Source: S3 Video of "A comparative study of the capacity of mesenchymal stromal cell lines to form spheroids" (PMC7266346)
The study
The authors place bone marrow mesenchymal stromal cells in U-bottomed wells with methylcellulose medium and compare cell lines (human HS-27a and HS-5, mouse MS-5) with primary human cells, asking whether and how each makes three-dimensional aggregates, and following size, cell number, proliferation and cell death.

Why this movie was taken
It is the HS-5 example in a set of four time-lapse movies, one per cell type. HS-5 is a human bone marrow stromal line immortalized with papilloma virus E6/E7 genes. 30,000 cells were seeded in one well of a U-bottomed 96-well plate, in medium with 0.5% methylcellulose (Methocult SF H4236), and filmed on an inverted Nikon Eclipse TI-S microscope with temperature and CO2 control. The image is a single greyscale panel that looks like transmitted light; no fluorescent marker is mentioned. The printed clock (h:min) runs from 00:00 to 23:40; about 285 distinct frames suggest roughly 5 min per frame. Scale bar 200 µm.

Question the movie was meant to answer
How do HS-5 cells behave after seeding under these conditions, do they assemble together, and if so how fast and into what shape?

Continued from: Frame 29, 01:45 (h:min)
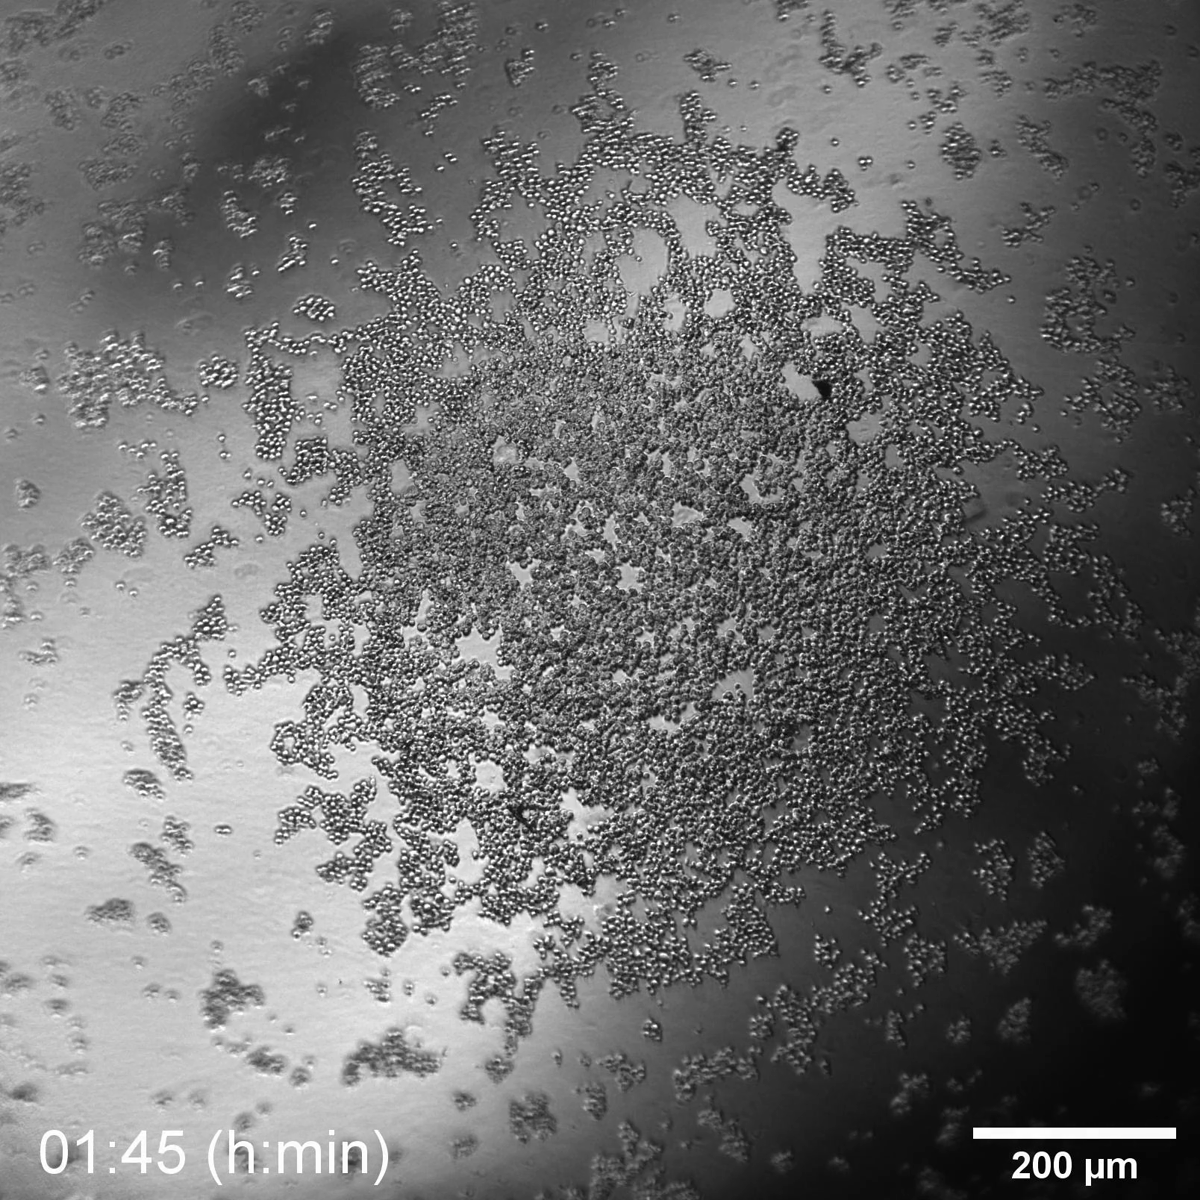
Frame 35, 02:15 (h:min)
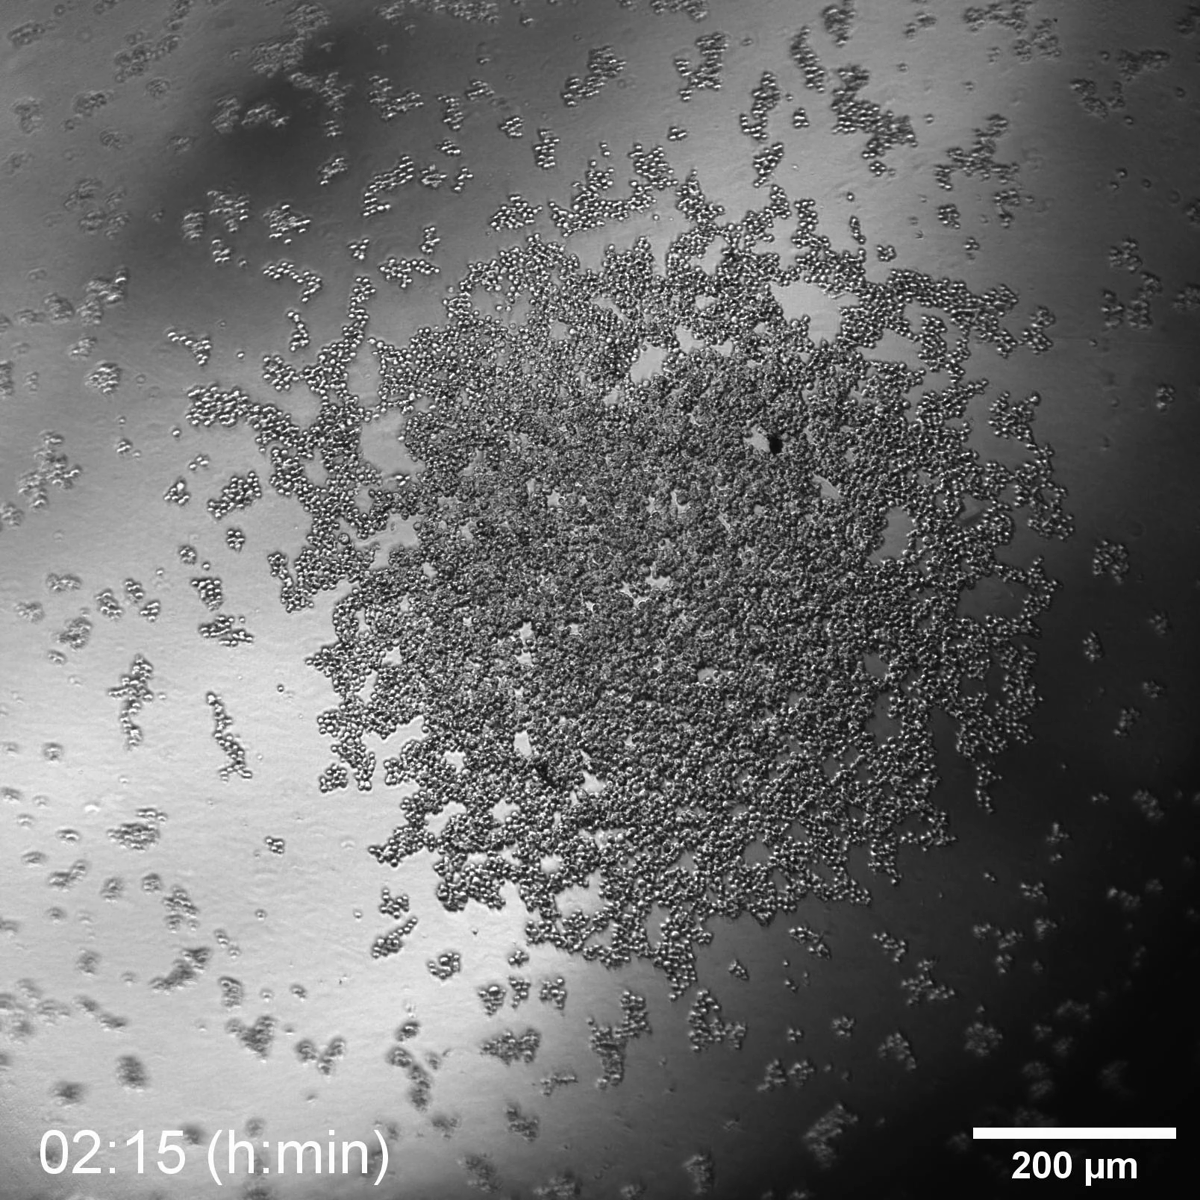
HS-5 cells are now packing into a denser, smaller raft even though new groups keep joining, so compaction outpaces supply. The raft shrinks from roughly 880 to 780 µm across, and most central pores narrow or close. On the lower left flank, a patch slides in at 9-11 µm/min and docks by 02:05, and later arrivals there are smaller and sparser.

Inside the raft, the upper right dark clump slows from about 4 to 2 µm/min as it nears the centre. The slope flattens there and packed cells resist, so gravity remains sufficient; but uniform contraction would also move inner cells more slowly, so this gradient cannot separate the two. Losing area while gaining cells requires tighter packing and probably stacking, which fits the darker centre.

Cells stay round at the branched margin, and large pores persist near the upper edge. Contacts therefore seem strong enough to hold the net together, but actomyosin has not yet visibly smoothed its outline.

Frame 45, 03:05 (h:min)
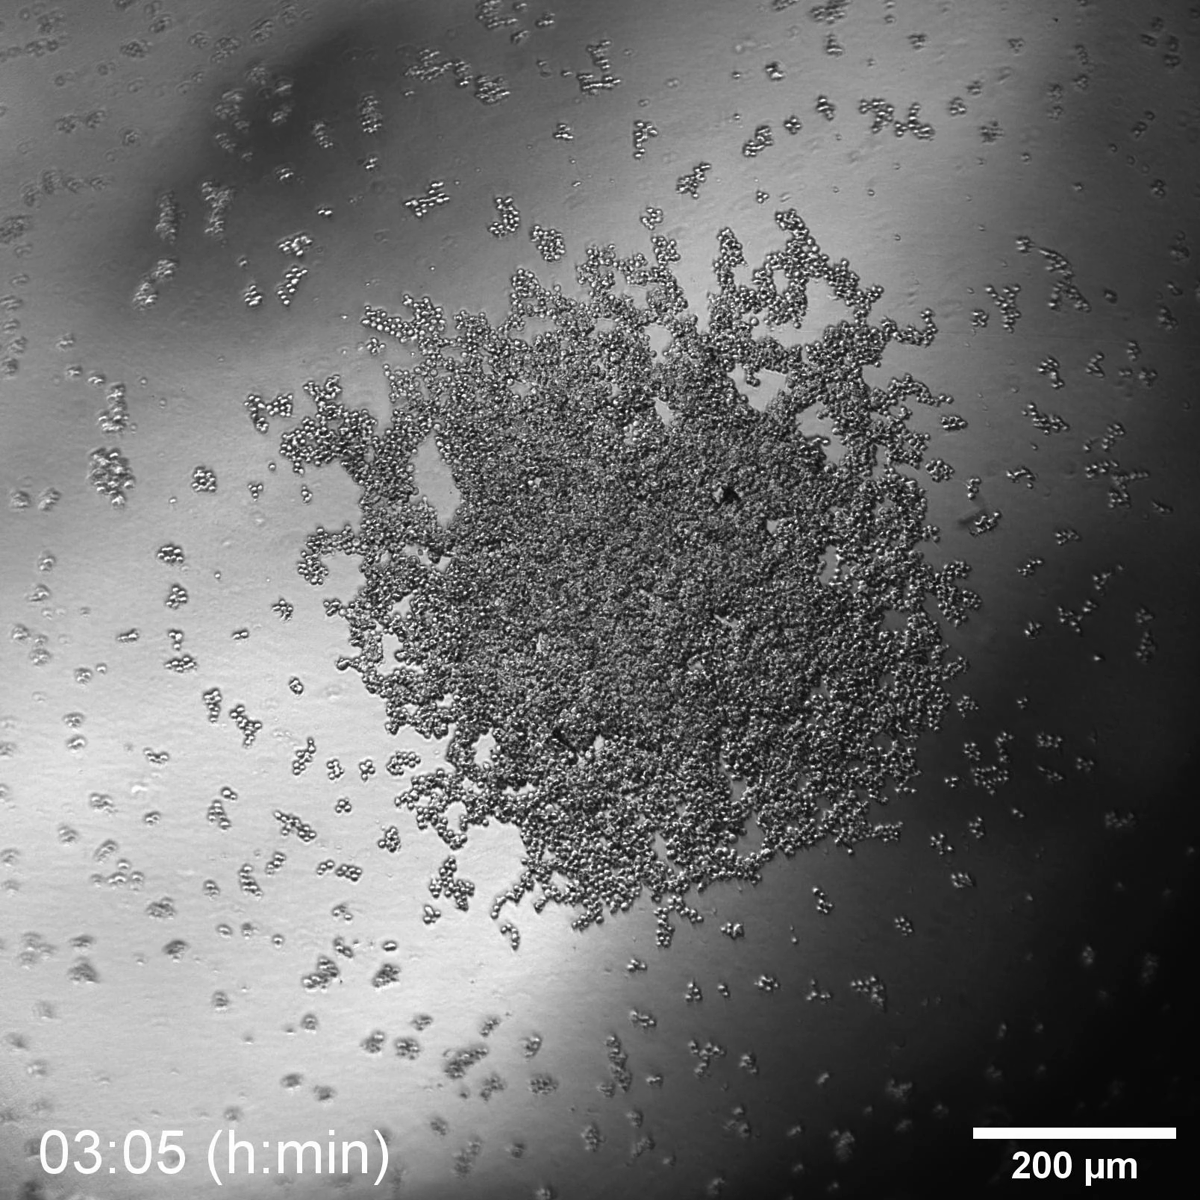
HS-5 cells are still compacting their raft, but more slowly as its interior becomes tightly packed. The two embedded dark clumps, useful passive markers, draw together from about 400 to 290 µm apart, while the raft narrows from about 780 to 700 µm. So cells already inside are being squeezed together, rather than only the rim closing in. The upper clump slows from about 1.7 µm/min before 02:40 to about 0.9 afterwards, as expected if packed cells increasingly resist gravity on a flattening floor. Weak contraction could contribute.

Most central pores have closed, probably with more cell stacking. Larger holes persist in the upper and left rim, where cells are less crowded. On the left flank, a chain slides in at 5-6 µm/min and appears to join by 02:40; remaining outlying groups are mostly small, so supply is running down.

Rim cells stay round in branched arms. Their contacts hold, but no contractile smoothing of the outline is visible yet.

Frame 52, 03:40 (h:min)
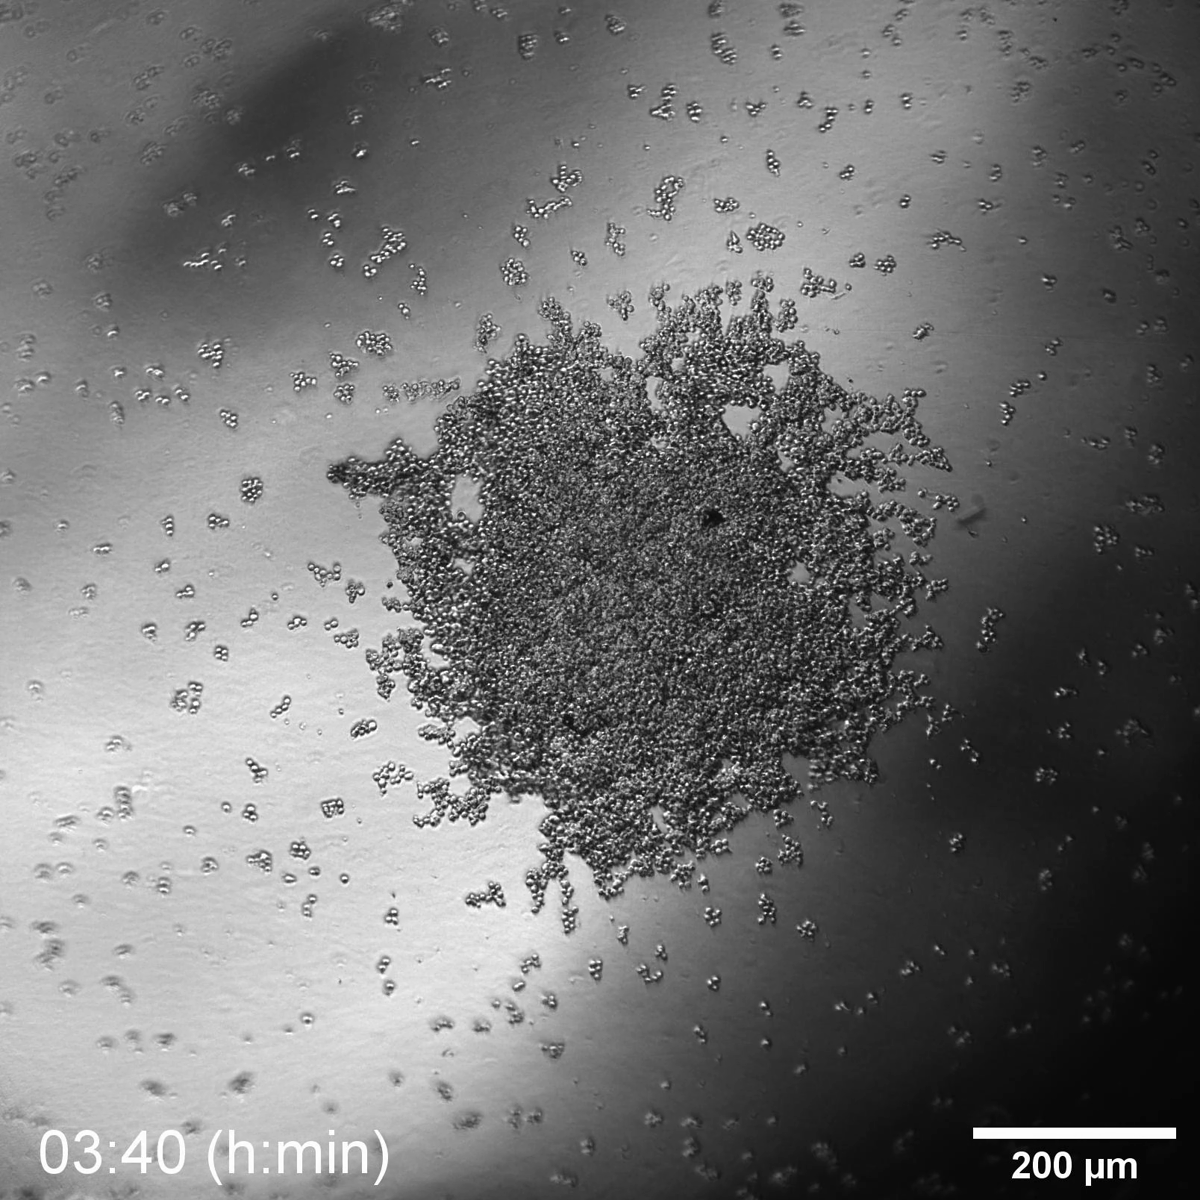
HS-5 cells are still tightening the raft throughout its interior, and some rim groups now start to collapse into thicker clumps. The raft narrows from about 700 to 605 µm, while the two embedded dark clumps draw together from about 290 to 245 µm. This similar fractional shrinkage means packed inner cells keep rearranging or stacking, not just the rim closing in.

The upper left lobe is the most informative. Between 03:25 and 03:40, its broad patch narrows sideways into a dense, dark radial bar, and a lower left lobe also darkens as its pore closes. Sliding downslope would mainly shorten a lobe towards the centre, so this suggests that the sheet is folding onto itself or contracting locally through actomyosin; polymer attraction could also help. Cells remain round, so contraction is unproven.

On the opposite flank, the rim hardly advances and gaps between its arms persist or widen, so compaction is uneven. Small groups still arrive, including one that docks at lower left by 03:40.

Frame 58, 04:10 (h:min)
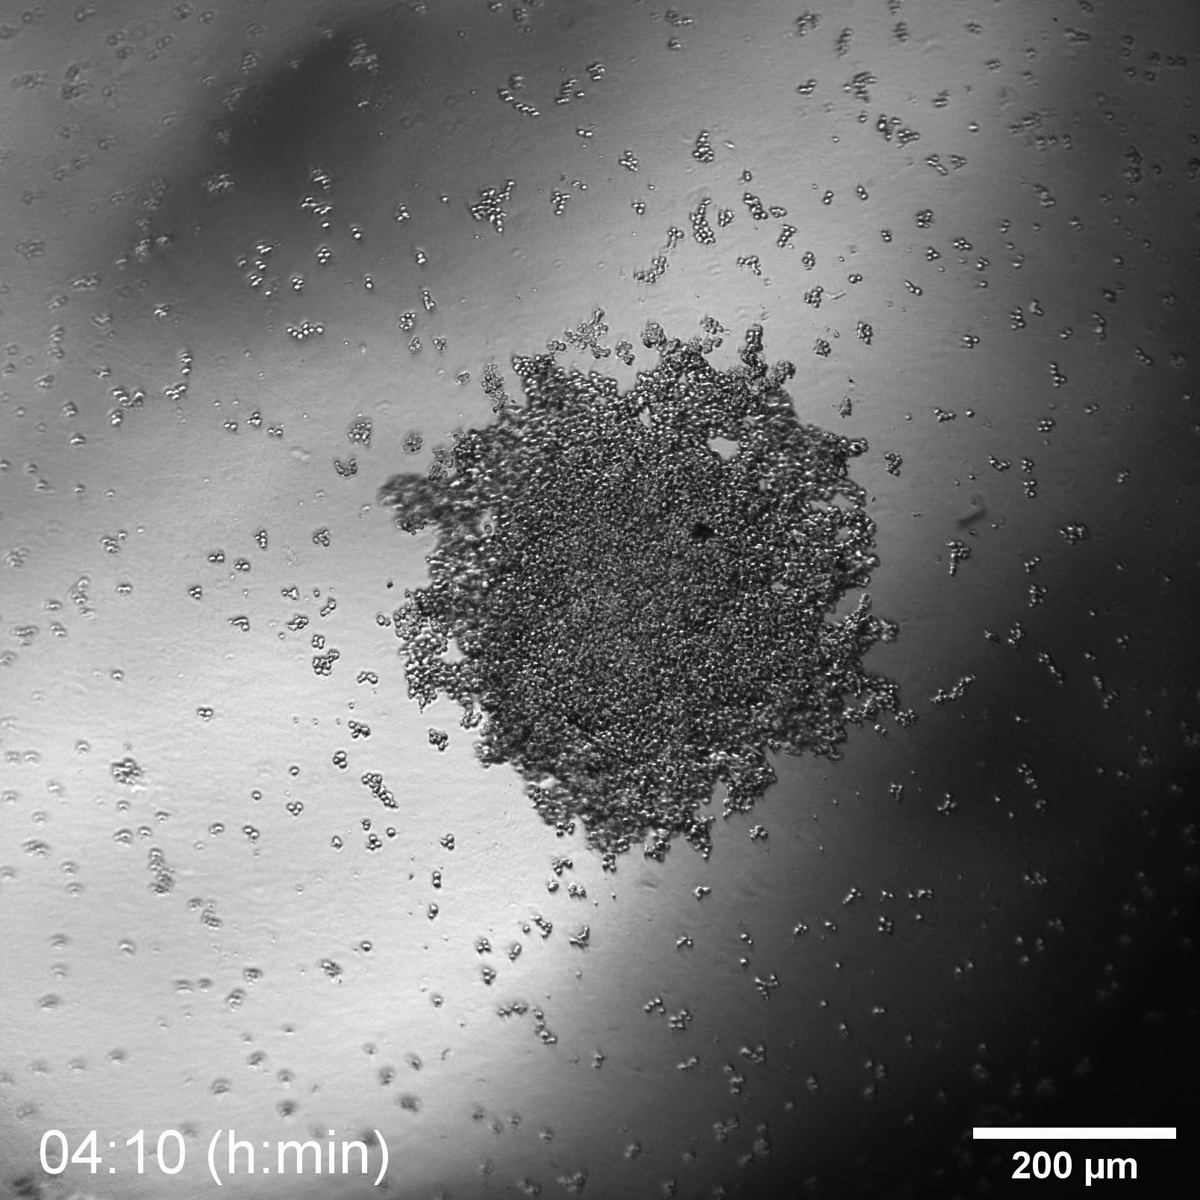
HS-5 cells now behave as a coherent sheet whose edge is peeling away from the well wall. The upper left lobe blurs from its tip at about 03:45, and by 04:10 the blur spreads along that flank, while the raft interior and many nearby floor groups stay sharp. Focus drift is therefore unlikely. With floor beneath it, the rim has probably lifted or piled upward, supporting the earlier folding reading.

Gravity alone should press a loose rim onto the slope, so contacts must carry force. Actomyosin tension could curl the edge, but buckling as the sheet is crowded into the bowl could do so too.

The raft shrinks from about 605 to 490 µm across, and the previously lagging right flank now retracts at roughly 2 µm/min, drawing in its arms. The upper clump moves only about 0.6 µm/min, so the rim closes faster than the packed interior. Most rim pores narrow or close. Where still sharp, cells look round, and the outline remains ragged: a compacting sheet, not yet a spheroid.

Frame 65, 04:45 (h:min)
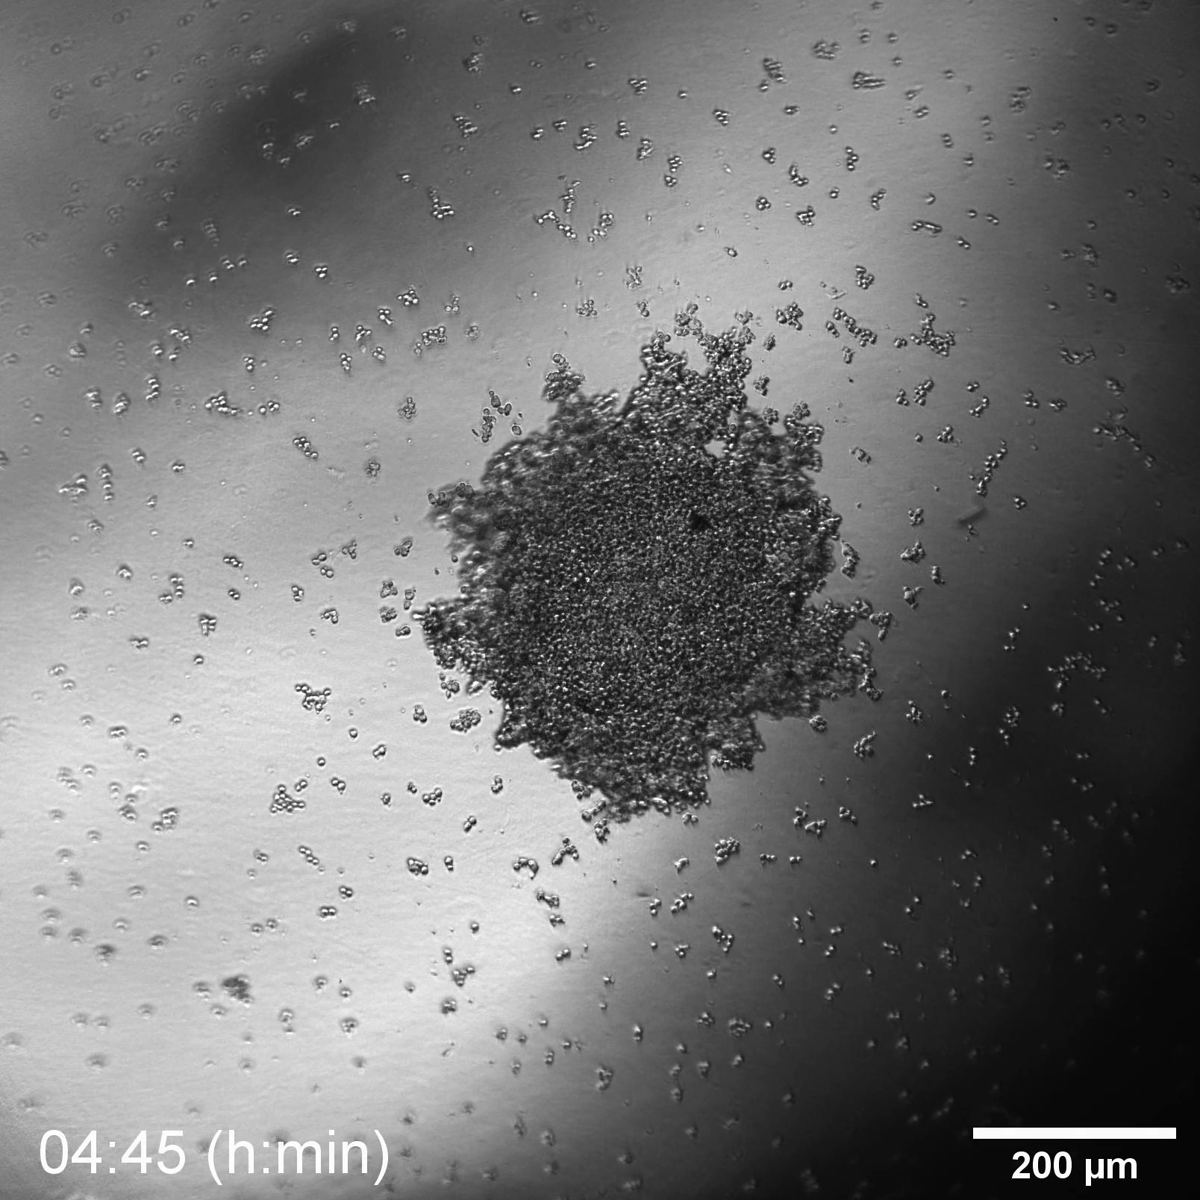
HS-5 cells are now compacting mainly at the rim, while the packed core hardly changes. The embedded dark clump moves only about 10 µm in 35 minutes, yet the lower and right margins retreat at roughly 1 µm/min and the lifted upper left lobe draws in about 50 µm. Sharp, round cells become a blurred, darker band along that flank, and patches of the right rim begin to blur too, so edge cells are probably piling or folding onto the mass.

The clearest event is on the left: a loose arm with a gap persists until about 04:25, then collapses by 04:35 into a dense, dark knob. This fits cohesive cells pulling together, by actomyosin tension or adhesion reducing exposed surface; a fold tipping over under gravity could look similar.

The upper rim lags, still flat, branched and gaining small groups. Gravity still delivers material, since an isolated clump on the lower left slope slides at 7-8 µm/min. The outline remains ragged: not yet a spheroid.

